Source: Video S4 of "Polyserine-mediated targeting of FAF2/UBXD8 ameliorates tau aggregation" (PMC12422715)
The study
The authors fuse candidate proteins to a Halo tag, with or without a polyserine stretch intended to direct them to tau aggregates, and test what they do to tau aggregation in cultured cells, flies and mice. FAF2/UBXD8 is a membrane-inserted adaptor protein.

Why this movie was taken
It is one of four live-imaging conditions (Halo alone, polyserine-Halo, polyserine-targeted FAF2-Halo, and FAF2-Halo); by caption and file order this is FAF2-Halo without polyserine. HEK293T tau biosensor cells express a P301S tau repeat domain fused to CFP and YFP. They were transfected with the Halo plasmid 24 h earlier, then given Cy3-labelled fibrils of recombinant tau (seeds) by lipofection immediately before imaging. Blue: Hoechst (nuclei). Green: tau-YFP. Magenta: presumably the Halo fusion (JF646 ligand). White: presumably Cy3 seeds; the colours are not stated for this movie. Not every cell need carry the Halo fusion. Single panel, spinning disk confocal, one frame per 10 min for 18 h; printed clock is hours:minutes. Scale bar 5 µm.

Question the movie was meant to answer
In cells with or without FAF2-Halo, what happens to the tau seeds, the tau-YFP and the FAF2-Halo signal over time, and where is each relative to the others?

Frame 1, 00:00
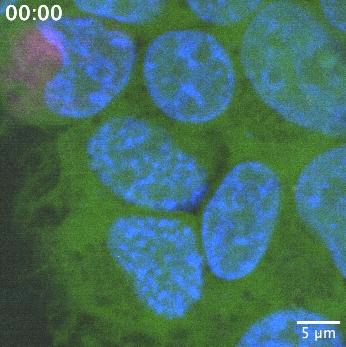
These HEK293T cells hold their tau reporter in a soluble, unaggregated state. The P301S repeat domain fused to YFP spreads evenly through the cytoplasm, with a weaker signal over the nuclei and no bright inclusions; the darker cytoplasmic patches are probably organelles that exclude it. Soluble tau rarely nucleates by itself, but a fibril that reaches the cytosol can template it, and growing inclusions then draw in the diffuse pool. Lipofection helps seeds across the membrane, often by way of endosomes, so a lag is expected.

FAF2 normally sits in ER and lipid-droplet membranes, where it recruits the p97/VCP unfoldase to ubiquitinated proteins. Without polyserine, the test is whether FAF2-Halo meets tau aggregates unaided and alters their growth or persistence.

Only one cell shows clear presumed Halo signal: a hazy juxtanuclear pool, strongest along an indented side of its nucleus. That fits ER and nuclear-envelope membrane, though a crowded perinuclear compartment pressing on the nucleus is also possible. Its neighbours, with no detectable Halo, serve as internal comparisons. No seed can be identified confidently; a pinpoint at the edge of one Halo-negative nucleus could be a small fibril or noise. The nuclei are interphase, with intact outlines and textured chromatin.

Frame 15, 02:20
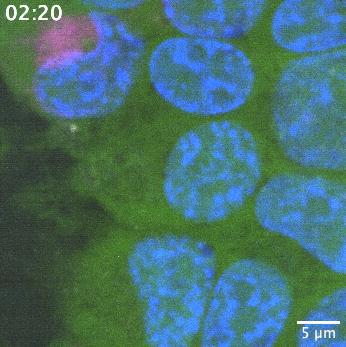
The tau reporter is still soluble more than two hours after seeding: tau-YFP remains diffuse in every cell, with no inclusion, as expected if few seeds have reached the cytosol or templating is still in its lag. Presumed Cy3 seeds are now arriving, as small puncta that come and go from about 00:30, mostly along the free edge of the colony but also deeper between cells, as with a bright one at 01:40. One now lies just beyond the nucleus of the Halo-positive cell, separate from its Halo pool and without a tau-YFP focus. It could be on the surface, in an endosome or in the cytosol.

The FAF2-Halo pool has become brighter and more compact, and the nucleus now curves around it, with faint Halo signal along the nuclear rim. This supports ER and nuclear-envelope membrane, probably crowded by overexpression, and not recruitment to tau.

Neighbouring nuclei shift and change shape as the cells rearrange, without dividing. The earlier pinpoint stayed fixed while its nucleus moved away, so it is probably a detector artefact, not a seed.

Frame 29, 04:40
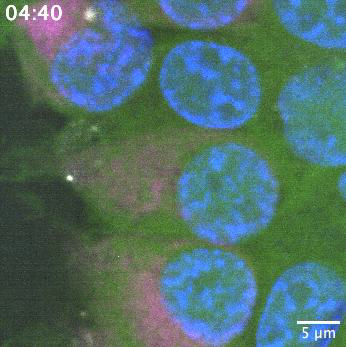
Two more cells at the colony edge are building up FAF2-Halo, so they no longer serve as the Halo-negative comparisons I proposed. Their presumed Halo signal emerges gradually from about 02:40-03:10, first as a faint cytoplasmic haze, then as a stronger patch beside the nucleus with a thin rim around it, clearest in the lower cell. This repeats the first cell's pattern and strengthens the ER and nuclear-envelope reading. Staggered plasmid expression is the likeliest cause, though slow ligand labelling or a focus shift could contribute.

Seeds are also more conspicuous. From 02:50 a cell margin below the colony's free edge carries many small Cy3 puncta, with one large, bright clump at 03:00 only, so seed load differs greatly between neighbours. By 04:40 a compact, bright seed sits at the outer tip of the middle cell, and a larger, hazier one lies between the first cell's Halo pool and its nucleus; membrane-bound, endosomal or cytosolic positions all remain possible. Neither has gathered a visible Halo shell or tau-YFP inclusion, although the bright seed signal could mask a little of either. Tau-YFP elsewhere stays diffuse, so FAF2-Halo is accumulating on membranes before any visible aggregation.

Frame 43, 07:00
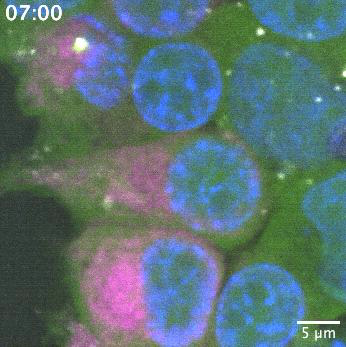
The tau reporter may be starting to convert at seed sites. In the middle cell, a tau-YFP patch lies beside the Cy3 focus at 06:40 and fringes it at 06:50, as expected if a fibril is recruiting soluble tau; by 07:00 the focus is dim again, so it has probably moved out of the focal plane. In the first cell, the seed beside the nucleus is compact and very bright from about 05:00 and stays about 2 µm² in area. It shows a faint tau-YFP edge at 07:00, but its tint is no stronger than that of other seeds lying in tau-YFP-filled cytoplasm, so conversion there is unproven. Cytoplasmic tau-YFP is not visibly depleted, so any conversion is small.

By 07:00 many puncta also lie among cells without evident Halo. Several right-hand nuclei blur at the same time, so a focus change may have revealed surface or endosomal seeds as well as new arrivals.

FAF2-Halo keeps accumulating, fastest in the lower cell, where a dense juxtanuclear mass flattens the nucleus and the perinuclear rim strengthens. This fits expanding, crowded ER membrane. The first cell's seed overlaps its Halo pool, but no Halo shell forms around it, so proximity alone does not show recruitment.

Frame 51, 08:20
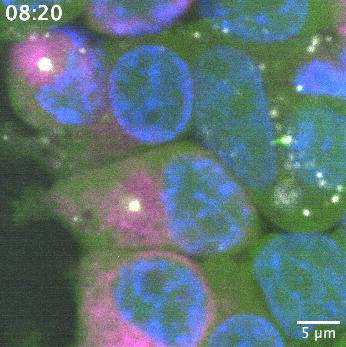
Seeded tau aggregation now looks convincing, and the clearest example is in a cell without evident FAF2-Halo. Small tau-YFP foci appear among the right-hand seeds from about 07:50, and by 08:20 a short tau-YFP streak projects from one seed. Because the streak extends beyond the Cy3 signal, bleed-through cannot easily explain it; the fibril is probably templating reporter onto one end, although seed movement between channel exposures could cause some offset. Diffuse tau-YFP remains abundant.

The middle cell retracts its long process by 07:30. Its mixed focus then brightens sharply from 07:40 and ends up within the juxtanuclear FAF2-Halo pool. Retraction may have carried it there, or dynein may be moving an endosome or aggregate inward.

FAF2-Halo intensifies beside the first cell's nucleus, and a faint rim emerges around the neighbouring round nucleus, again suggesting ER and nuclear-envelope membrane. Both bright seeds lie inside Halo-rich regions without a distinct Halo shell, so shared juxtanuclear crowding still explains the overlap.

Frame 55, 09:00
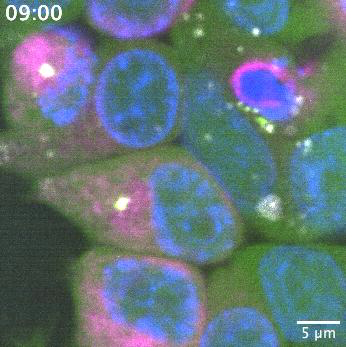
Seeded tau aggregation is progressing at the right-hand site. The single tau-YFP streak becomes a curved string by 08:30, and by 09:00 several tau-YFP beads lie in a row, with Cy3 at one end. Tau-YFP now reaches well beyond the seed, supporting real templating; the beads could be new seeded foci, fragments or parts of one bent aggregate. The middle cell's focus also gains a tau-YFP edge by 08:50-09:00, consistent with recruitment. By contrast, the hazy Cy3 cluster below tightens without tau-YFP, so it is probably held in endosomes or on the surface.

A strongly FAF2-Halo-positive cell enters beside the beads at 08:30, with a uniformly dense nucleus, vacuole-like gaps and much less tau-YFP than the living Halo-rich cells. By 09:00 its visible cytoplasm has shrunk, leaving a Halo-rimmed nucleus with small DNA-positive bodies alongside, though movement through focus contributes. It is probably dying or already dead, from overexpression, lipofection or phototoxicity: a leaky plasma membrane would release soluble reporter but keep membrane-inserted FAF2-Halo. The beads abut its edge but stay outside the Halo rim, probably in the neighbouring cell, so this is contact without FAF2 recruitment.

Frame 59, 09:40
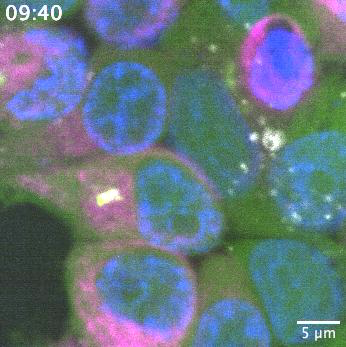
The middle cell's tau aggregate is now growing quickly inside the FAF2-Halo pool. Its compact focus lengthens from about 09:20 into a bar roughly 3 µm long by 09:40, with strong tau-YFP over much of the Cy3. Its imaged area nearly doubles in 40 minutes, from about 2.4 to 4.2 µm². This fits recruitment of soluble reporter, although clustering of seeds may add to it. Halo stays diffuse around the bar without forming a shell, so FAF2 residing nearby has not visibly prevented growth here. The first cell's inclusion dims at 09:40 as it reaches the edge of the field, which says nothing about clearance.

The right-hand tau-YFP beads gather into a clump by 09:10, shift along the cell boundary, then fade to a faint streak by 09:40. Movement out of focus is likelier than clearance, since nearby structures change too. The Cy3 cluster below travels upward, ring-like and still without tau-YFP, supporting an endosomal or surface location.

The supposed dying cell shows abundant Halo-rich cytoplasm again by 09:20, so its earlier shrinkage was largely rotation or focus. Its dense nucleus and scant tau-YFP still favour a dying or dead cell, but apoptosis is unproven.

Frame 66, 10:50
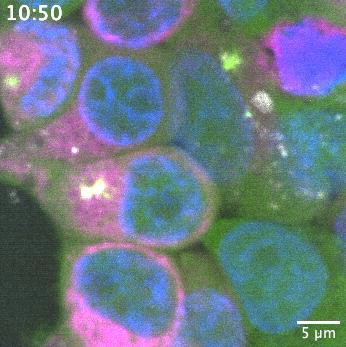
Tau aggregates are persisting in strongly and in weakly FAF2-Halo-positive cells. The right-hand aggregate reappears by 10:00 as a compact clump beside the dim nucleus, supporting the view that it had left focus rather than been cleared. Tau-YFP now dominates over a small Cy3 core, as expected if recruited reporter outweighs the original fibril. A weak Halo haze now lies in the cytoplasm around this nucleus, so the cell is no longer a clean Halo-negative comparison, though glow from the bright neighbour contributes. A tiny new tau-YFP focus appears farther along that nucleus at 10:40, while the large Cy3 cluster still recruits none.

The middle cell's bar becomes lobed, with small side beads, and its imaged area rises from about 4.2 to 6.0 µm² by 10:50, probably through growth, branching or clustering of fibrils; rotation could contribute. FAF2-Halo remains diffuse around it, while perinuclear rims strengthen in the lower and top cells, again favouring membrane residence over tau recruitment. The first cell's inclusion returns dimly by 10:10 and is clearer at 10:40, fitting a focus or field change rather than loss.

The stressed cell's nucleus becomes uniformly dense from about 10:20 and angular by 10:50, with little cytoplasmic Halo left in view. This revives the case for death by pyknosis, though focus still matters and no fragmentation is clear.

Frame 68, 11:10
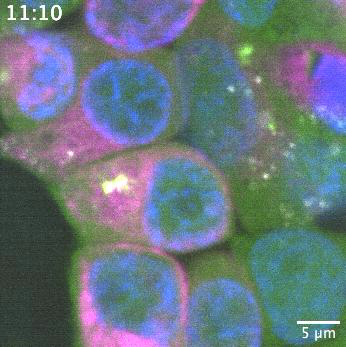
Seeded tau aggregates persist, but visible growth has slowed. The middle cell's lobed aggregate keeps nearly the same outline and strong tau-YFP and Cy3 overlap as it shifts with its nucleus toward the right-hand cells. It therefore behaves as a stable inclusion carried with the cell. FAF2-Halo remains diffuse around it, with no shell, and a small Cy3 seed in the Halo-rich cytoplasm of the round-nucleus cell still recruits no tau-YFP. Residence near FAF2 thus neither marks nor predicts aggregation.

Among the right-hand cells, the tau-YFP clump thins at 11:00 and rounds up again by 11:10, probably through rotation or focus. The large Cy3 cluster fades to a haze by 11:10, with a small tau-YFP focus now beside it. This could be its first templating, or an existing aggregate moving into view.

The stressed cell's Halo-rich cytoplasm returns, split from the dense nucleus by a vacuole-like cleft, so its apparent loss at 10:50 was again largely positional and is weak evidence for death.

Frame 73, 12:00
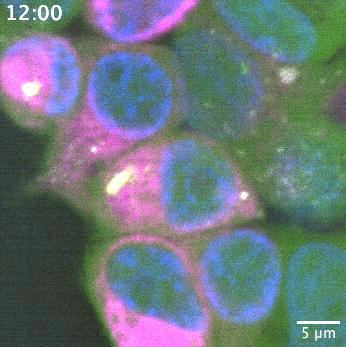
Tau aggregates now stand out inside the FAF2-Halo pools of two cells, so high local FAF2-Halo has not prevented their persistence. The first cell's inclusion brightens again from 11:30 and by 12:00 is compact, with strong tau-YFP and Cy3, in a much brighter Halo pool. Its gradual return suggests refocusing, but its imaged area, about 3.8 µm², exceeds the 2.9 µm² seen before it dimmed at 09:40, so some growth is likely too. The middle cell's lobed bar straightens into a smoother rod 4-5 µm long, probably through fibril packing or rotation, with modest growth possible. It lies at the outer side of the Halo pool, with no distinct shell.

The right-hand tau-YFP clump is bright at 11:20, dim at 11:30 and gone by 11:40, too abruptly to establish clearance. A weak Halo network now surrounds the dim nucleus even though the bright neighbouring cell has left view, so this cell expresses a little FAF2-Halo itself. The Cy3 cluster returns without obvious tau-YFP, weakening my suggestion of first templating there. A Cy3 spot appears at the middle cell's inner tip at 12:00, either newly taken up or newly in focus.

Small round gaps in the lower cell's dense Halo mass could be vacuoles or lipid droplets.

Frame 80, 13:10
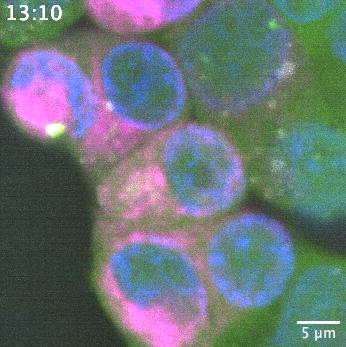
The first cell's tau aggregate is persisting, and probably still growing, as its imaged area reaches about 4.6 µm² by 12:50. It shifts from inside the FAF2-Halo mass toward its outer margin from 12:20 and reaches the cell edge at 13:10, where tau-YFP extends beyond the Cy3 core. No Halo moves with it as a shell, which favours crowding over binding, but the cell's profile changes too, so its position may partly reflect viewing angle. The sharper tau-YFP could likewise be recruitment or a new angle.

The middle cell's rod fades to a haze between 12:50 and 13:10. Its nucleus changes profile too, so rotation or loss of focus is likelier than disaggregation by p97. In other HEK-derived cells, tau repeat-domain inclusions cleared with a half-life of about 12 h, in a VCP-dependent way (PMC9894937), far slower than this.

The round-nucleus cell extends and then retracts its process. A Cy3 punctum, probably the same one throughout, travels to the tip by 12:50 and back to the nucleus by 13:10, several micrometres per frame and without tau-YFP. This fits an endosome carried on microtubules.

The right-hand tau-YFP focus persists as a thin string, then a dot, apart from the still unconverted Cy3 cluster.

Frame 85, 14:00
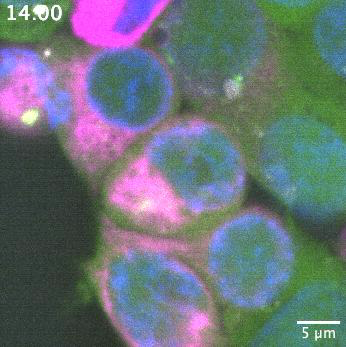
Seeded tau aggregates persist despite abundant FAF2-Halo. The first cell's inclusion keeps both tau-YFP and Cy3 throughout, lying against the Halo mass again by 13:20, dimming at 13:50 and returning compact at 14:00. The middle cell's inclusion returns as a hazy patch at 13:20-13:30, is lost again, and shows as a small mixed focus in its brighter Halo pool at 14:00. This flickering favours changing focus over disaggregation.

Beside the dim right-hand nucleus, a tau-YFP focus sits against the Cy3 cluster from 13:40 and stays with it as both shift. This reopens the possibility of templating there, though an existing aggregate could have docked. The round-nucleus cell's roaming Cy3 punctum still recruits no tau-YFP.

The top cell's position abruptly shows intense Halo, sharp-edged, uniform DNA and much less tau-YFP at 14:00. Loss of soluble reporter with retention of membrane-inserted FAF2-Halo would fit death with a leaky membrane, while mitosis would not explain it. A different, already dead cell moving in is also possible; one frame cannot decide.

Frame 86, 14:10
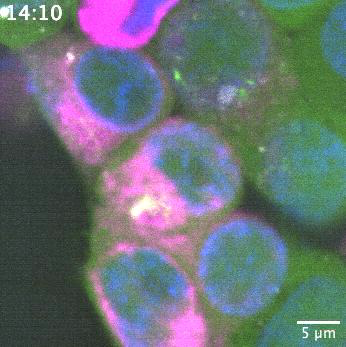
The middle cell's tau aggregate was not dismantled. It is back at 14:10 as a lobed inclusion about 5 µm long and 2.5 µm wide, with tau-YFP and Cy3 still together inside the FAF2-Halo pool. Reassembly to that size within ten minutes is unlikely, so its fading after 12:50 was probably loss of focus, as suspected. It now covers about 8 µm², against 6.5 µm² at 12:50, which suggests continued growth or a flatter view. Halo again surrounds it without forming a distinct shell.

The first cell's nucleus, Halo pool and inclusion all fade to a haze together. The whole cell has therefore probably moved away or out of the focal plane, which says nothing about aggregate clearance.

Around the dim right-hand nucleus, tau-YFP now forms a short rod at the nuclear margin and a few small foci beside the Cy3 cluster. The cluster itself stays largely tau-YFP-free, favouring neighbouring aggregates over templating on it.

The top cell's intense Halo, scant tau-YFP and uniform, band-like DNA persist, so this was not a one-frame flicker. Pyknosis is likelier than mitosis.

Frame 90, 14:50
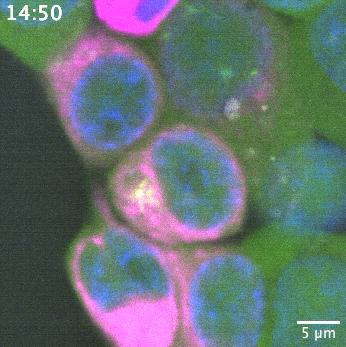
The middle cell is rounding up and pulling free of its neighbours while its tau aggregate reaches its largest extent so far. Dark gaps open along its border from 14:30, yet its interphase nucleus stays intact, so this need not be mitosis or death. By 14:20 thin strands containing both tau-YFP and Cy3 arc through the FAF2-Halo pool, suggesting a fibril network or clustered seeds, and at 14:30 the branched inclusion covers about 11 µm², well above its 4 µm² at 09:40. Growth has therefore continued in a cell with abundant FAF2-Halo. By 14:40 the inclusion looks compact against the nucleus, and at 14:50 it is dim and speckled; since the Halo pool around it also weakens, rotation or defocus is likelier than p97 disassembly. Halo strengthens around the nuclear rim, again favouring ER membrane.

In the lower cell, dense FAF2-Halo now presses a concave face into the nucleus, without visible tau. In the round-nucleus cell, the Halo pool shifts around the nucleus.

Beside the dim nucleus, tau-YFP foci persist and the Cy3 cluster remains largely unconverted. A Halo spot, then a haze, appears nearby, too briefly to show recruitment. The top cell's unchanged dense DNA makes pyknosis likelier than mitosis.

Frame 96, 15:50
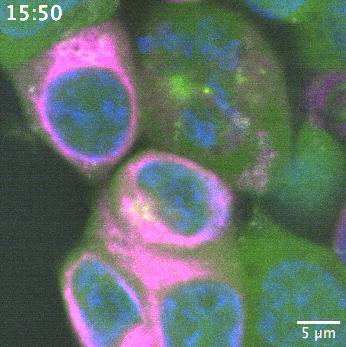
The large, dim-nucleus cell beside the round-nucleus cell is entering mitosis while carrying tau aggregates and only a weak FAF2-Halo signal. Its chromatin looks finely clumped at 15:40; by 15:50 the smooth nuclear outline is gone, irregular DNA clumps lie scattered, and diffuse tau-YFP fills the space between them. This fits nuclear-envelope breakdown in prometaphase better than pyknosis. Bright tau-YFP foci and a hazier patch now lie among the chromosomes, so aggregates have not prevented entry. They probably moved inward once the envelope barrier was lost, or came into focus; the haze could also be reporter near a spindle pole. The Cy3 clusters sit more peripherally, largely unconverted.

The middle cell remains in interphase, its mixed inclusion flickering in brightness but persisting inside FAF2-Halo without a shell. Halo strengthens in the round-nucleus cell's cap and rim, and a Halo-rich wedge grows in the cell just to the right of the lower cell from 15:10, again favouring ER. A small Halo spot roams without tau-YFP, probably a vesicle or debris.

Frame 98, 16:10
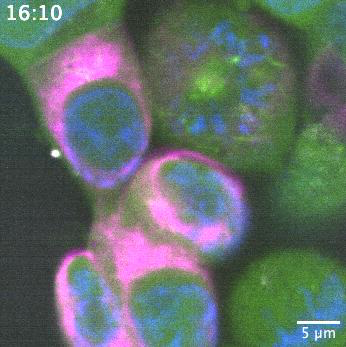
Two cells with little or no FAF2-Halo are now in mitosis. In the aggregate-carrying cell, whose Halo signal is weak, the scattered DNA clumps resolve into discrete chromosomes, most of them arranged in an arc around a tau-YFP haze by 16:10. This supports prometaphase and my spindle-pole suggestion: the tau repeat domain can bind microtubules, so the broad haze is probably reporter on a spindle seen obliquely, though a loose aggregate remains possible. Sharper tau-YFP foci and thin streaks persist among and beyond the chromosomes, so nuclear-envelope breakdown has not dissolved the aggregates. A Halo-negative cell at the lower right, beyond the cell with the Halo wedge, rounds up by 16:00, and its smooth nucleus gives way to irregular chromosome arms; its tau-YFP stays largely diffuse.

The middle cell's inclusion is missing at 16:00 and 16:10 while FAF2-Halo stays dense and cuts into a changing nuclear profile. Given its earlier returns, rotation or defocus is likelier than clearance.

A Cy3 particle outside the colony at 16:00 may be the bright one touching the round-nucleus cell at 16:10, without tau-YFP, consistent with a seed landing on the surface.

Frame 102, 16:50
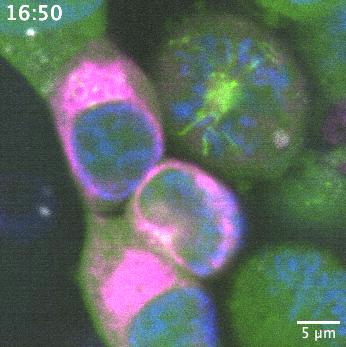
The aggregate-carrying cell is stalled in prometaphase, with tau-YFP organised around what is probably a spindle pole. The central haze brightens and sharpens from 16:20 to 16:40 into a star-like body with chromosomes splayed radially around it. This fits reporter on a monopolar spindle, or a bipolar one seen end-on, though an aggregate gathered at the pole would look similar. Rigid tau-YFP rods between and beyond the chromosomes are probably fibrils or reporter-coated microtubule bundles. The round Cy3 cluster sits at the periphery, unconverted. No metaphase plate has formed about an hour after envelope breakdown. Aggregates could be interfering, but the lower-right cell, with mostly diffuse tau-YFP, also lacks a clear plate after some 50 minutes. Phototoxicity is equally plausible: in other human cells strong illumination delays chromosome alignment and centrosome separation (PMC10620154).

In the middle cell, a pale spot at 16:40-16:50 in the FAF2-Halo pool that indents its nucleus may be the inclusion returning to focus. The lower cell leaves view by 16:50. Its right-hand neighbour's Halo wedge compacts into a dense mass that flattens the nucleus, without visible tau foci, while the round-nucleus cell's cap gains vacuole-like gaps.

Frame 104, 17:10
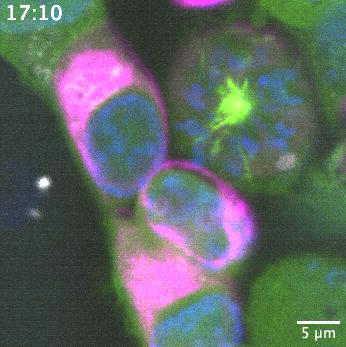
The stalled mitotic cell, still with little evident FAF2-Halo, is concentrating tau-YFP into a dense body at the centre of its chromosomes. The loose star with one long arm at 17:00 becomes a very bright core about 4 µm wide with short, stiff spikes by 17:10. That compactness shifts my reading toward a fibrillar aggregate gathered at a spindle pole, perhaps by minus-end-directed transport, rather than reporter simply coating microtubules; refocusing on a monopolar or end-on spindle could still explain it. Chromosomes still ring the body without a plate, and the peripheral Cy3 cluster remains unconverted. In the lower-right mitotic cell, most chromosomes leave view while tau-YFP stays diffuse.

The middle cell's pale spot disappears by 17:00, so return of its inclusion is unconfirmed. FAF2-Halo now runs in bands along both sides of its nucleus, with DNA on either side of one band at 17:00, suggesting ER-lined folds of the nuclear envelope. Pale spots in the round-nucleus cell's Halo cap may be Cy3 seeds, without clear tau-YFP.

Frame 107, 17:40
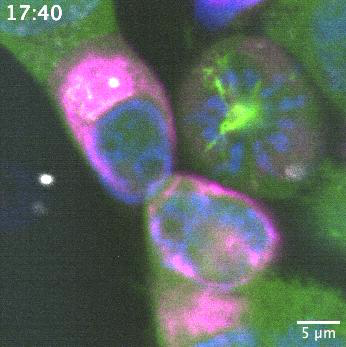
The aggregate-carrying mitotic cell remains in prometaphase nearly two hours after its nuclear envelope broke down, while the other mitotic cell has probably exited. At the lower right, DNA arms and a smoother DNA patch share the view at 17:20. By 17:30 that site holds a spread cell margin with fine protrusions and a smooth, interphase-like nucleus. No plate or anaphase was seen, so a neighbour spreading into its place is also possible.

In the stalled cell, chromosomes now form a clearer rosette, many as short rods pointing toward the tau-YFP core, as expected if microtubules from a central pole hold them; a bipolar spindle seen end-on could look similar. The core keeps its spikes until 17:30, then becomes a looser, streaked wedge by 17:40, with rods and small foci reaching beyond the chromosomes. This weakens my case for a compact aggregate: fibrils and reporter-coated microtubules may be mixed there. The peripheral Cy3 cluster remains unconverted.

In the round-nucleus cell, one pale spot sharpens into a bright Cy3 punctum inside the FAF2-Halo cap, supporting a seed there, without visible tau-YFP or a Halo shell. In the middle cell, the Halo band reaches into the lobed nuclear profile, strengthening the envelope-fold reading; its tau inclusion remains out of view. A Halo-rich profile with dense DNA reappears above, probably the top cell, still favouring pyknosis.

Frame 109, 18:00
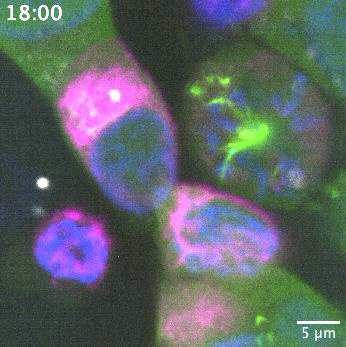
The aggregate-carrying mitotic cell, with weak FAF2-Halo, is still in prometaphase more than two hours after envelope breakdown. Its rosette loosens and no metaphase plate forms. Tau-YFP's wedge-shaped core now has long, curved arms, while peripheral foci round up by 18:00. Curved arms suit reporter-coated microtubules or flexible fibril bundles, so core composition remains unresolved.

New tau-YFP foci appear at the lower right, in a cell with diffuse tau-YFP, little or no evident Halo and a smooth interphase-like nucleus, probably the one that had been in mitosis. They are faint at 17:50 and sharper at 18:00, without evident Cy3. They could be seeded by undetectably small fibrils, or have moved into focus with their Cy3 core elsewhere; in related biosensor cells, essentially all cytoplasmic aggregates contained Cy3 seed after 24 h (PMC12934672).

In the round-nucleus cell, the Cy3 punctum stays inside the FAF2-Halo cap without visible tau-YFP. The middle cell's Halo streaks now cross its nuclear profile, again suggesting envelope folds; its inclusion's fate remains unknown.

A shrunken cell with dense DNA, patchy Halo and almost no tau-YFP appears outside the colony at 18:00, probably a dead cell that drifted in.

Overall, FAF2-Halo mostly marked ER-like membranes, without a consistent shell on tau or demonstrated clearance.

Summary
HEK293T biosensor cells began with diffuse, soluble tau-YFP (00:00). Presumed Cy3 seeds appeared from about 00:30, but convincing aggregation came only at 07:50-09:00, when tau-YFP extended beyond seeds. This lag fits slow cytosolic entry followed by templating, in which a fibril recruits soluble reporter and the inclusion grows. Most Cy3 puncta never visibly gained tau-YFP, probably because they stayed on surfaces or in endosomes. The middle cell's inclusion grew from about 1 µm² (07:40) to 4 µm² (09:40) and 11 µm² (14:30), moving in and out of focus.

FAF2-Halo, evident in one cell at first, rose in several from about 02:40. It filled juxtanuclear masses and nuclear rims, consistent with ER and nuclear-envelope membrane crowded by overexpression, and deformed nuclei. A tau-aggregate-carrying cell with weak Halo entered mitosis at 15:50 and remained in prometaphase at 18:00 around a dense tau-YFP core, while its other cytoplasmic tau-YFP looked dim, as expected if reporter had concentrated there.

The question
The movie answers localisation fairly clearly but FAF2's effect only partly. Some seeds gained tau-YFP, both with strong FAF2-Halo (09:40, 12:00, middle and first cells) and without it (08:20-09:00, right-hand cells); others stayed unconverted, including one inside a Halo-rich cap at 18:00. Aggregates lay within or beside Halo pools at 12:00, 13:10 and 15:50 without a consistent Halo shell, so overlap probably reflects juxtanuclear crowding.

FAF2-Halo did not prevent growth, but may limit it. The largest interphase inclusion here, about 11 µm², compares with roughly 32 µm² in the Halo-alone movie, 28 µm² with polyserine-Halo and under 3 µm² with polyserine-targeted FAF2. One field per condition, possibly with different display scaling and seed load, makes this only suggestive. Clearance is unresolved: the middle cell's inclusion returned at 14:10 but was unseen at the end. In other cells VCP-dependent clearance of tau inclusions takes about 12 h per halving (PMC9894937), so this movie is too short to exclude it.

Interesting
1. *Prolonged prometaphase (15:50-18:00).* The tau-YFP core may be an aggregate at a spindle pole, reporter on microtubules, or both. Another cell, with diffuse tau, rounded up at about the same time and had probably left mitosis by 17:30. In the polyserine-Halo movie, an aggregate-carrying cell with little Halo also formed no plate for over an hour, as its compact aggregate frayed. This points to tau aggregates rather than FAF2, but strong illumination also delays alignment (PMC10620154). Tubulin and centrosome markers, photobleaching of the core, and unseeded or less-illuminated controls would test this.

2. *Nuclear deformation beside FAF2-Halo.* Crowded ER may press on the nucleus and line envelope folds (15:50, 18:00). I am fairly confident of the association, but not that FAF2 causes it; the first nucleus was already indented at 00:00. ER and lamin markers, electron microscopy, and membrane-insertion or p97-binding mutants would help.

3. *Seeds that stay unconverted.* The large right-hand Cy3 cluster gained little tau-YFP while foci formed nearby, suggesting that membrane escape limits templating. Confidence is moderate, because the cluster was not tracked continuously. Endosome and galectin markers, with surface quenching of Cy3, could locate such seeds.

